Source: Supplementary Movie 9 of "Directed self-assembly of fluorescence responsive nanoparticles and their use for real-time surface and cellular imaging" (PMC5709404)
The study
The authors make nanoparticles in water from the block co-polymer poloxamer-188 (P188) and a water-insoluble near-infrared dye (NIR-AZA fluorophore 1). The particles, called NP1-P188, are designed so that the dye's brightness depends on its surroundings. They test them with temperature changes, drug crystals, fibres, insulin fibrils and cells.

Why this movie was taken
It is the longer time-lapse of the drug-crystal tests, here with paclitaxel, a hydrophobic drug. There are no cells. Crystals of mixed sizes and shapes, as supplied, settled on a glass-bottomed well; excess water was removed, NP1-P188 solution was added, and imaging began immediately, with the solution left in place. Single panel: near-infrared fluorescence of the dye, shown in white (excitation 640 nm, emission 705 nm; widefield, 60x oil objective, deconvolved). The clock in the frames runs from 0 to 40 min, one frame every 2 min. The scale bar is probably 20 µm (taken from the supplement's legend for the matching overlay images).

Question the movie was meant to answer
Does the dye fluorescence in the field change over 40 min with the particles, and if so, where and when?

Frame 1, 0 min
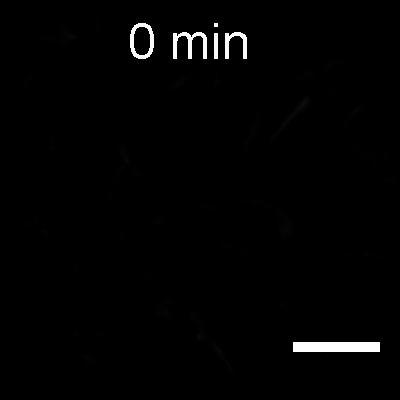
The system here is a drug solid meeting a dye carrier, with no cells involved. Poloxamer-188 has two water-loving poly(ethylene oxide) arms flanking a greasier poly(propylene oxide) block, and in water it holds the insoluble NIR-AZA dye in NP1-P188 particles. The dye is designed to emit weakly inside them and to brighten when its surroundings change. Packed dye molecules may quench one another; a wet, polar particle interior is another possibility, since related aza-BODIPY dyes in Pluronic particles emit weakly in water-rich surroundings and strongly in less polar ones (PMC7183047). Paclitaxel crystals offer such a change: a hydrophobic surface onto which the polymer could adsorb and the dye could transfer into an emissive form. The experiment asks whether that hand-over happens, how fast, and on which crystals.

At 0 min almost all the dye is still silent. The particle solution bathes the whole field yet gives no visible glow, as expected if the particles keep the dye switched off. A few very faint, straight streaks, the clearest a slender rod about 13 µm long, suggest that some needle-like crystals have already picked up a little emitting dye in the short time since mixing. Weak scatter or intrinsic crystal emission could also contribute. Crystals that carry no emitting dye are invisible in this channel: the matching transmitted-light view shows that the dark field already holds large lath bundles and a dense mesh of needles.

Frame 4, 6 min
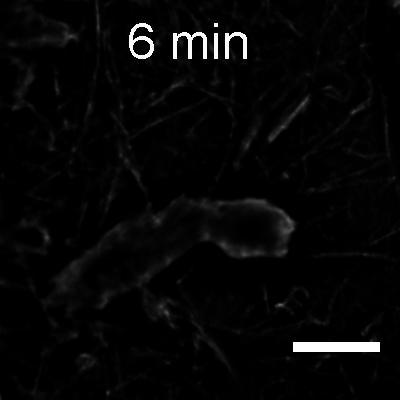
The dye is switching on at the surfaces of the paclitaxel solids, while the surrounding particle solution stays dark. By 2 min the short rod seen earlier and the outline of a large bent body, about 60 µm long, already emit, and both brighten further through 6 min. This steady gain at fixed positions argues against scatter or intrinsic crystal emission as the main source, since neither should grow.

The large body is brighter along its edges than inside, which fits dye held at the drug–water interface rather than soaking into the lattice. In the matching transmitted-light view it is two bundles of laths, an elongated one and a blunt one, so water and particles should reach its outside before its inner clefts. Probably particles meet the hydrophobic faces, the poloxamer adsorbs, and dye molecules separate or enter less polar surroundings enough to emit.

The fine needles light up in the same minutes, faintly traceable at 2 min and clear by 6 min. They are existing crystals collecting dye, because the transmitted-light view shows the same mesh already in place at 0 min.

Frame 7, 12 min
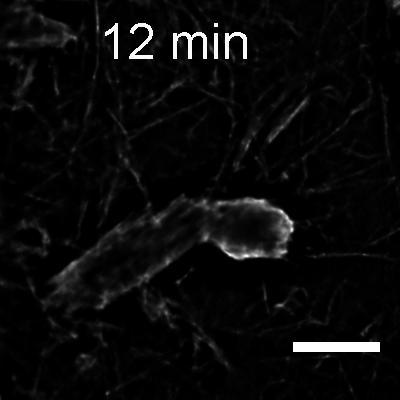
Emitting dye keeps accumulating on the large paclitaxel body, and this surface is not yet saturated. Its outline brightens from frame to frame through 12 min, most strongly around the blunt, rounded end, whose rim more than triples from 6 to 12 min, while the solution stays dark. Continued delivery from the surrounding particles would explain this steady gain. The bright rim may partly reflect steep side faces seen edge-on, which stack more dye along the line of sight, so it does not by itself prove that the rim binds more dye per area.

Lengthwise streaks now show on the elongated part, whose far end is ragged. Dye is marking the bundled laths that the transmitted-light view shows there, though slightly sharper focus may help reveal them.

The short rod, an early responder, still gains by about a third, but in smaller steps each frame, perhaps because its small, fully exposed surface is filling. The needles brighten by roughly a third to two thirds along existing paths without clear lengthening, again well behind the large body's gain. Thin, isolated crystals thus seem to approach their limit sooner than the thick bundle.

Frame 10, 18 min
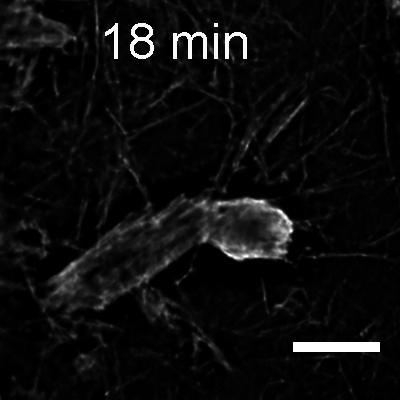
The large paclitaxel body now gains emitting dye mainly across its broad faces, while its rim, already bright, rises less. The interior of the blunt end, nearly dark at 12 min, fills with mottled signal by 18 min, and the lengthwise streaks on the elongated part grow denser. Probably dye is still adsorbing on the faces in view, especially at steps and ridges, while the steep edges approach a plateau. Dye seeping into cracks between bundled laths could look the same, and a small focus shift toward a face could add to the effect, so this does not show entry into the lattice.

The short rod dims slightly, through bleaching, loss of dye or focus, which weakens the idea that it simply filled up. Most needles change little, though a few faint strands near the large body become easier to trace. The body's outline stays put, so the solid shows no visible dissolution or growth, and the solution remains dark.

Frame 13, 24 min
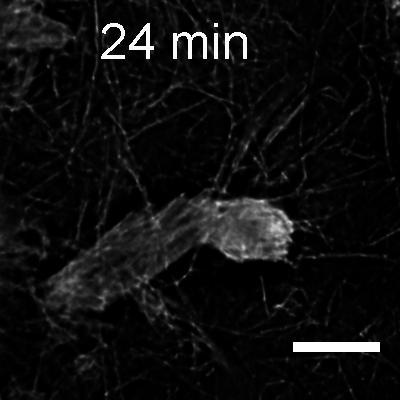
Emitting dye still accumulates on the paclitaxel solids, by about a fifth across the whole field, and the gain sits in the thick crystal bundles. The inner face of the blunt end more than doubles its signal, until by 24 min it carries fine streaks nearly as bright as its edge, and the elongated part gains about 30%. A second solid near the field's edge gains about a third as it changes from outlined to filled. Probably dye is now reaching clefts and laths inside the bundles, later than the exposed sides.

Part of the pattern is probably optical. The blunt end's rim dims slightly, the short rod falls by about 15%, and many needles become thinner and crisper on unchanged paths, which together fit a focal plane moving from the crystals' side walls toward one face. A simple trade between rim and face would not raise the total, however, because the rim loses far less than the face gains. Bleaching at the rim cannot be excluded.

The needles change little overall, which fits nearly filled thin crystals, while a few fine strands beside the blunt end begin to brighten. The solution stays dark and the large solids keep their outlines.

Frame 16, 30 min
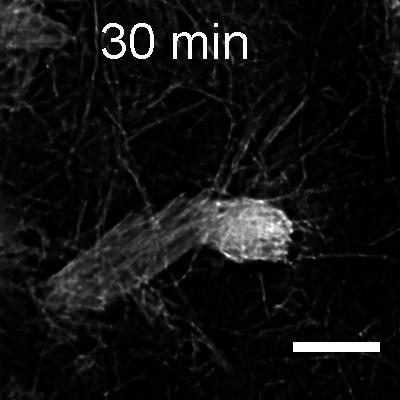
Emission rises again on all the thick paclitaxel solids, not only on one face, so dye uptake is probably still running about 30 min after mixing. The blunt end of the large body leads: its inner face doubles from 24 to 30 min and now outshines much of its edge, and that edge brightens too, by about 30%, instead of fading. The elongated part gains about 30% as its streaks sharpen, and the second solid near the field's edge gains about 40%. A rise on rim, face and separate solids together favours added dye over a pure focus change, although a tilted face coming into focus could exaggerate the blunt end.

Uptake is uneven. Many needles hold steady or dim slightly, as expected if thin crystals are near a plateau, while the blunt bundle offers many clefts and lath surfaces that fill late. The tuft of very fine strands beside the blunt end nearly doubles its signal. The transmitted-light view shows fine bristles there from the start, so these are more likely existing strands gaining dye or coming into focus than new growth. The needles keep their paths and the large solids their outlines, and the solution away from them stays dark.

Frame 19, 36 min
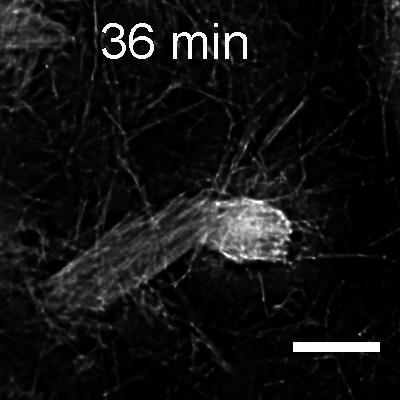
Dye transfer to the large paclitaxel solids slows toward a plateau in this plane; the whole field gains only about 10% more. The large body's blunt end reaches its brightest at 32 min, after which its face eases back while its rim still rises slightly and stands out more sharply; the elongated part gains only a few per cent. Either the accessible adsorption sites are nearly occupied, or focus has shifted back toward the side walls; bleaching could also mask slow uptake.

The exception is the tuft of very fine strands beside the blunt end, which gains about 70% and becomes steadily easier to trace through 36 min. Since fine bristles stood here from the start in the transmitted-light view, they are probably existing thin crystals collecting dye or coming into focus; added strands cannot be ruled out. A solid cut off by the field's edge also keeps brightening.

A faint diffuse glow now surrounds the blunt end. It may be out-of-focus light from the bright bundle and its bristles above or below the plane, though some emitting dye freed close to the surface is possible. Elsewhere the needles and short rod keep their paths, and the solution far from the solids remains dark.

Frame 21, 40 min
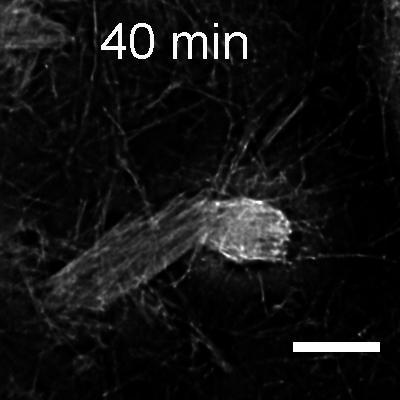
Dye uptake no longer outpaces signal loss on most crystals in this plane. Whole-field emission slips by about 5% from 36 to 40 min: the large body's blunt end loses about a fifth of its face signal while its rim holds better, and many needles and the short rod become fainter and a little softer. Because thick and thin crystals dim together on unchanged outlines, photobleaching or a small focus shift is more likely than crystals dissolving or shedding dye, though some release cannot be excluded. The tuft beside the blunt end rises slightly to 38 min and then holds, so it gives no sign of continuing needle growth. The faint glow around the blunt end persists, while the solution farther away stays dark.

Over the whole movie, dye on the drug surfaces went from nearly silent to clearly emitting. Emission climbed at a nearly steady pace to about 30 min, then slowed and peaked near 36 min. Exposed thin needles and the short rod came within reach of their plateau early, whereas the thick bundles filled from their edges inward and the bristle tuft lit last. That supports surface-triggered switch-on, probably as particles adsorb and their dye separates or enters less polar surroundings. The late plateau need not mean full surfaces, since bleaching or exhausted nearby particles could also produce it.

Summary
NP1-P188 particles carry the NIR-AZA dye in a weakly emitting state, probably through packed-dye quenching or a polar, wet interior. Paclitaxel solids offer a hydrophobic surface where poloxamer can adsorb and dye can emit. At 0 min the field is almost dark, with only faint streaks, including a rod about 13 µm long. By 2 min that rod, many needles and the outline of a large body, about 60 µm long, emit. The needles and rod reach half their final brightness within about 3–9 min and change little after about 16 min. The large body, two joined lath bundles in the matching transmitted-light view, is half-bright only at 16–18 min: its rim leads to 16 min, then its faces fill, with focal drift probably adding to the effect. A tuft of fine strands beside the blunt end lights last, mostly after 24 min. The blunt end peaks at 32 min, whole-field emission peaks near 36 min, and most solids dim slightly by 40 min. The solution away from the solids stays dark, though a faint glow surrounds the blunt end late; the large solids keep their outlines.

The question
Yes: dye fluorescence rises strongly, and it rises on the paclitaxel solids rather than in the bulk solution. The 0 and 12 min frames show this clearly, with edges and needles switched on at fixed positions and the liquid between them dark. The whole-field rise is nearly steady to about 30 min: about a third of the peak is reached by 10 min, three fifths by 20 min and nine tenths by 30 min. It then slows, peaks near 36 min and slips about 5% by 40 min. The movie therefore answers where clearly and when fairly well for the field as a whole; for single faces, focal drift and possible bleaching blur the kinetics. It does not show the molecular mechanism, and it includes no particle-free crystals for comparison.

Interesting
1. Thin isolated crystals light early and level off, while thick lath bundles fill from their edges inward for 30 min or more. Clefts between laths may slow particle entry and add hidden surface. Confidence is moderate for the order, low for the cause, because thick bodies also extend out of focus. Confocal stacks over time, with particles of different sizes, would test it.

2. A tuft beside the blunt end gains dye mostly from 24 to 38 min. Bristles are already there at 0 min in the transmitted-light view, so late dye uptake or focus is more likely than new needle growth. In that same view, several short, thick crystals a few micrometres long fade or shorten while the long needles persist, perhaps by dissolving; focus also wanders there, so confidence is low. Label-free stacks with and without added poloxamer would separate these.

3. The short rod emits early, falls by about a quarter from 16 to 24 min, nearly recovers by 36 min, then falls again. Bleaching alone would not give recovery, so focus is the simplest cause, with dye loss and renewed uptake a rival. Confidence is low. Z-stacks, varied light dose, particle wash-out and photobleaching one crystal would show whether bound dye exchanges.

